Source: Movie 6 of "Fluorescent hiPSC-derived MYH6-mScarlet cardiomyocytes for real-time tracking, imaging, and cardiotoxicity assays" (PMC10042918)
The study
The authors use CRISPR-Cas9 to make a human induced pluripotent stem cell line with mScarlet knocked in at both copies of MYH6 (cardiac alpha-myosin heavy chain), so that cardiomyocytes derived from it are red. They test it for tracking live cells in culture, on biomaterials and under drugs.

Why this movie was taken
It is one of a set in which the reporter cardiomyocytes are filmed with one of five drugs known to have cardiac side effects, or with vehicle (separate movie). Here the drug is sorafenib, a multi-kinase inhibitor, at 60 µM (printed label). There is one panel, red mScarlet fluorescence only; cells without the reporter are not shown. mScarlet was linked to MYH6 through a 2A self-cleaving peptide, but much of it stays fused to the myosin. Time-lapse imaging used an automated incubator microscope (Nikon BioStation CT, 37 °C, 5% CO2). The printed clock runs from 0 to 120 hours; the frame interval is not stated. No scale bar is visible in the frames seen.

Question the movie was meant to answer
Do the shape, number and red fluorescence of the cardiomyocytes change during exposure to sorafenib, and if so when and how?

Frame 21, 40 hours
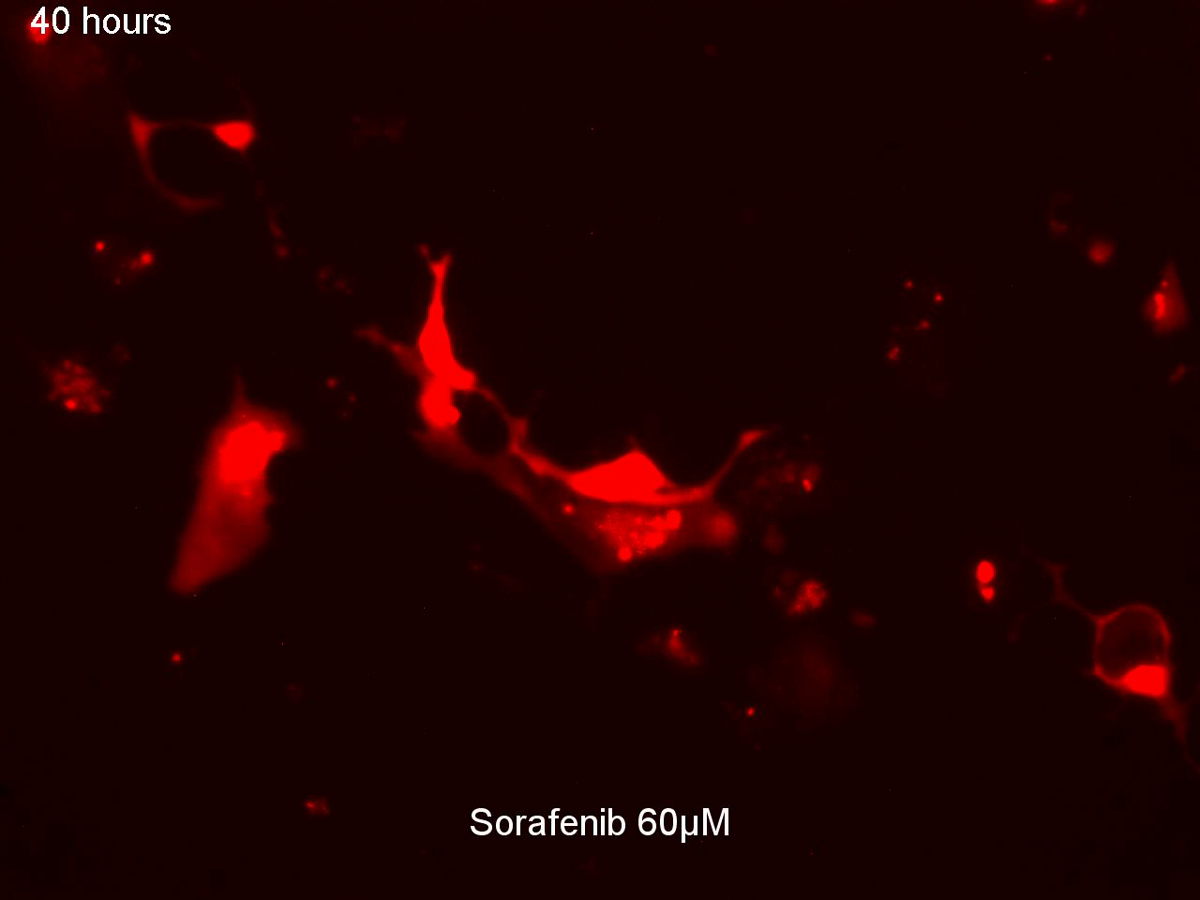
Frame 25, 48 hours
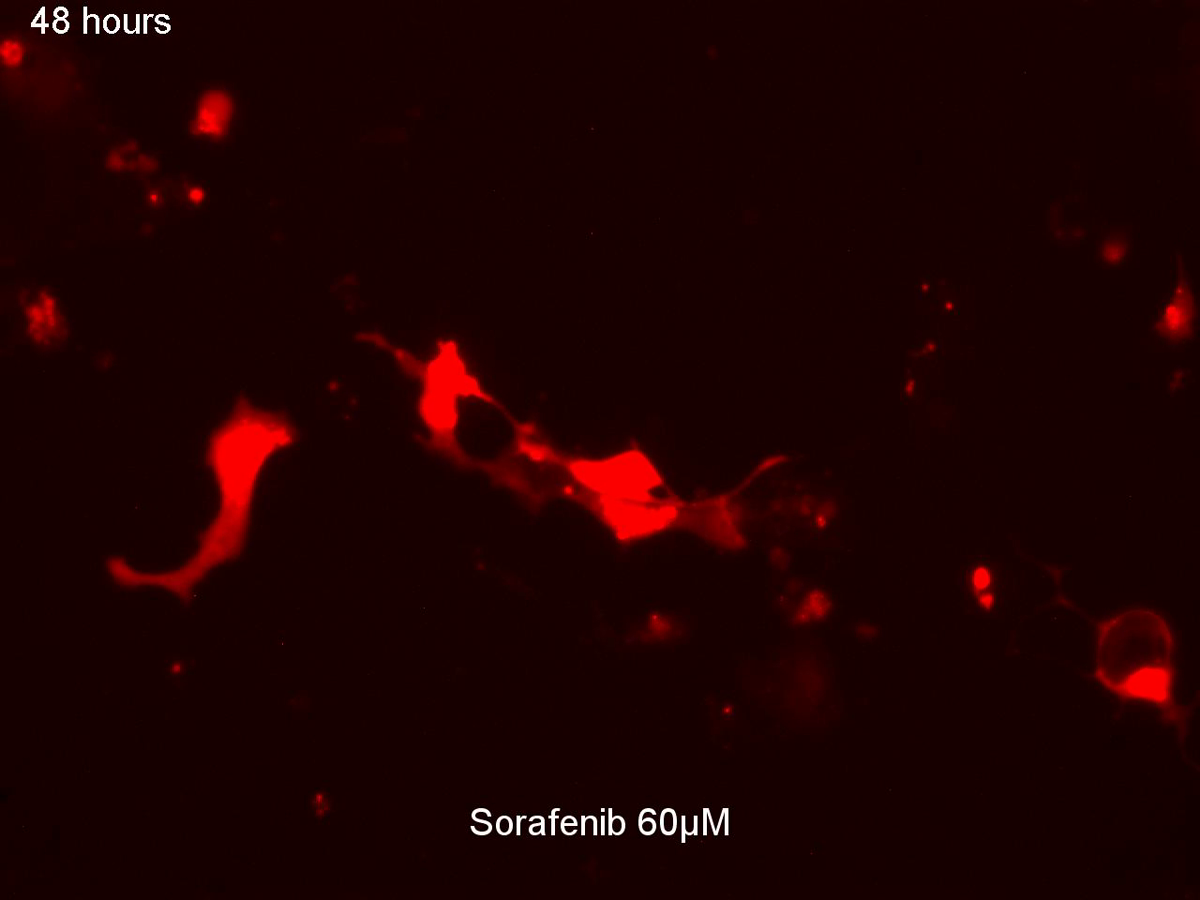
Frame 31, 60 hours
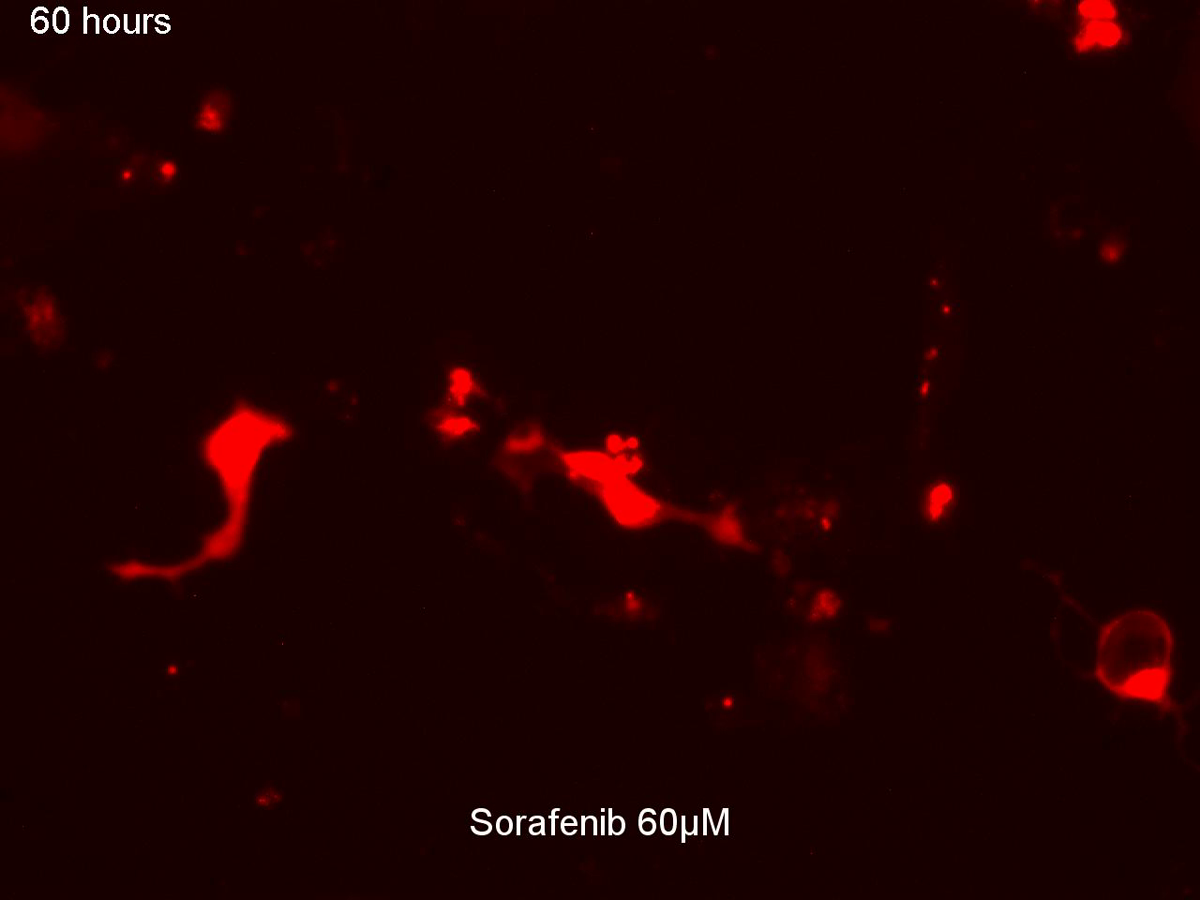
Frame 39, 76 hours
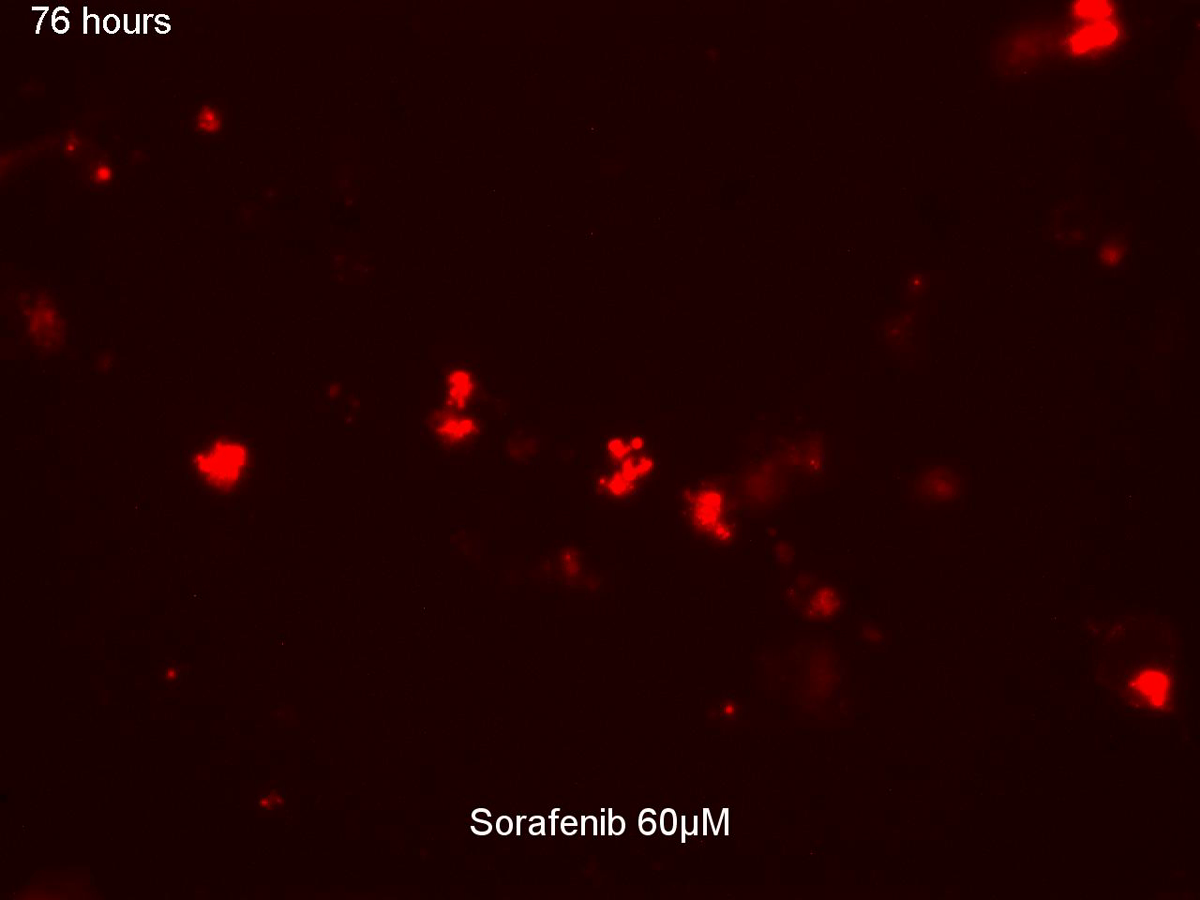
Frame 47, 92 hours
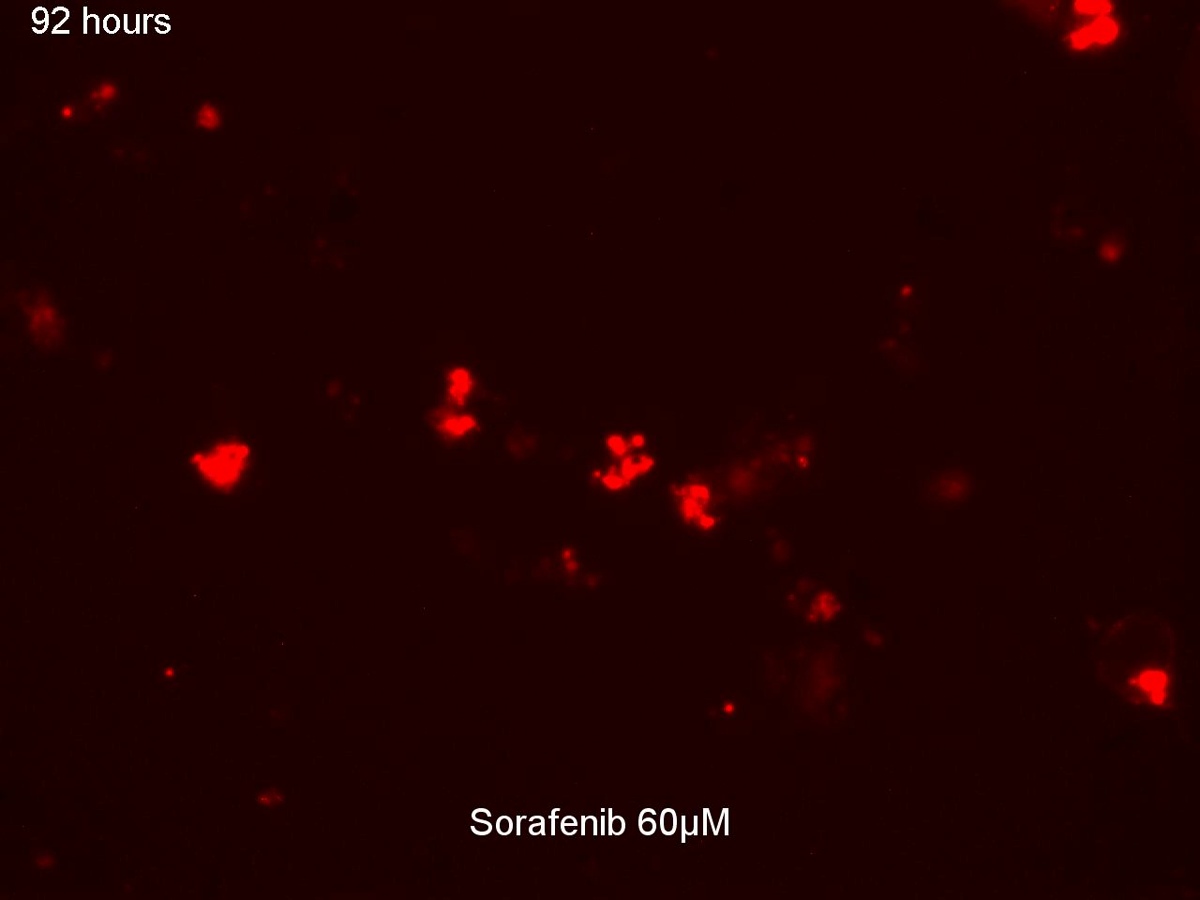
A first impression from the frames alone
A fading ghost turns into a compact bright dot before it finally dims: flattening or swelling, then condensation, then loss. Frames: at 60 h the piece has a bright cap. At 64 and 68 h it is a broad, dim, rounded patch. At 72 h a small bright dot sits at the same place, and by 76 h only a faint trace remains. My earlier notes read the fading as leakage of soluble mScarlet, but a cell that had fully leaked should not regain a bright compact body. Inference: the reporter was mostly retained while the cell flattened or ballooned (a large bleb or swollen cytoplasm). The cell then rounded up, concentrating the signal, and lysed between 72 and 76 h. This order separates thinning from leakage and questions the use of dimming alone as a death marker.

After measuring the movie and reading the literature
Dying heart cell brightens before going dark
In one sorafenib-treated heart-cell remnant, and one cell in a second drug's movie, a thin, dim sheet drew into a compact brighter ball while keeping most of its remaining red protein, and then lost most of it within four hours, so looking dim was not yet being empty.

The first reader saw a dim sheet of cardiomyocyte cytoplasm turn into a bright dot and disappear, and asked whether dimming means that the reporter has leaked out. The sequence is real, in one piece. Every second frame is a copy, so four images (64, 68, 72, 76 h) carry it; they are aligned to 0.2 px.

What cannot be tested here comes first: membrane integrity, cell height and the exact moment of loss.

The reader's own test was to add up the light. In a fixed outline the piece holds 220 thousand units at 60 h, 112 at 64 h, 102 at 68 h, 101 at 72 h as a dot, 30 at 76 h and 18 at 80 h. Over all outlines the 64-72 h loss is 10-23% and the 72-76 h loss 66-78%. Clipping or display gamma would raise the dot's share, so "mostly kept" is safe and "conserved" is not. A faint disc stayed to 120 h.

Two parts of the reader's account fail. Half the signal went between 60 and 64 h, when the bright bar disappeared and the lower sheet dimmed. And the piece shrank at every step instead of flattening or ballooning.

Did the dot come from elsewhere? The neighbour's beads are roughly accounted for by a cluster on the other side. Floating specks are common in these movies, but one would have to land inside the outline just as the sheet vanished, with a similar total.

One of five other movies gave a measured repeat. A sunitinib cell keeps 216-232 thousand units for 16 h, rounds into a ball of 260-265, and falls to 30 in the next image. The rise on rounding may be halo from its bright neighbour. Other drug movies were only viewed, and control in 8 of 31 images, without a similar event. Against a general rule, other cells that compacted under both drugs stayed bright to the end.

The best explanation is retraction and rounding of a dying cell still holding protein, followed by membrane failure. That last step is inferred; detachment leaving a footprint remains possible at about one in three.

Fig. 7B prints this field at 72 h and Fig. 7A plots 120 h endpoints; what I read of the paper and supplement does not describe the order, and supplementary images were not visible. The principle is known from GFP-expressing A549 cells (PMC6100089). What is left is a modest case, two events: local brightness is not reporter content.

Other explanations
(1) Floating debris landed there: about 0.08. For: transient compact dots exist, 3 other hits in this movie, 27 sunitinib, 20 control, 14 amiodarone, 29 astemizole, 0 doxorubicin. Against: the sheet vanished in the same interval, the dot lies in its outline, totals are similar, a residue stays. (2) Dot is a neighbour's bead trio moved left: about 0.08. Against: the beads are roughly accounted for by the cluster at x632 y475 at 72 h (330+205+17 px before, 499 px after, threshold 200); areas only, because the beads saturate. (3) Flattening or ballooning as cause of the 60-64 h fading: not supported. (4) Full leakage by 64 h: rejected, about 100k remained; partial leakage, or retraction of the bright bar into a neighbour at 60-64 h, is open. (5) Detachment at 72-76 h leaving a footprint: about 0.35. For: the residue could already lie under the dot (it exceeds the dot by >5 in only 54 of 1941 pixels). Against: a broad disc fixed to 120 h; in sunitinib the touching bright ball shrank to a granular remnant in place in the same interval, although simultaneous change in two cells could also be a disturbance of the dish. (6) Focus or bleaching: unlikely; x455 y406 keeps 351, 333, 346, 333, 330, 328k, though it is partly saturated, and unsaturated x41 y322 drifts 93 to 71k over 60-80 h, gradually.

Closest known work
Nearest, opened (passages): PMC6100089. GFP in A549 cells does not differ significantly between live and apoptotic populations and is lost with membrane damage; the authors advise multiparametric assays. Same: reporter retention in apoptosis, then loss at permeabilisation. Different: flow cytometry, other cells and drugs. Left as new: only a within-cell time order in 2 reporter cardiomyocyte events. PMC8720079 (opened, passages): gradual permeabilisation and dextran efflux in secondary necrosis of L929 cells. PMC8771548 (opened, passages): sorafenib causes necroptosis in cardiomyocytes; no reporter movie in the passages read. PMC3447146 and PMC12384366: abstracts only, not opened (apoptosis-to-necrosis switch in stem-cell cardiomyocytes; apoptotic contraction versus necrotic rupture in HeLa).

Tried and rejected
Drift, focus, bleaching. Duplicate frames: present, resolution is 4 h. Saturation and gamma: do not reverse the order, but prevent exact conservation claims. Transient-dot detector on six movies: it finds the 72 h dot, but cannot tell rounding from debris and missed the sunitinib repeat, which is larger; its counts say nothing about absence. Bead trio. Ballooning: area test negative. Six literature searches.

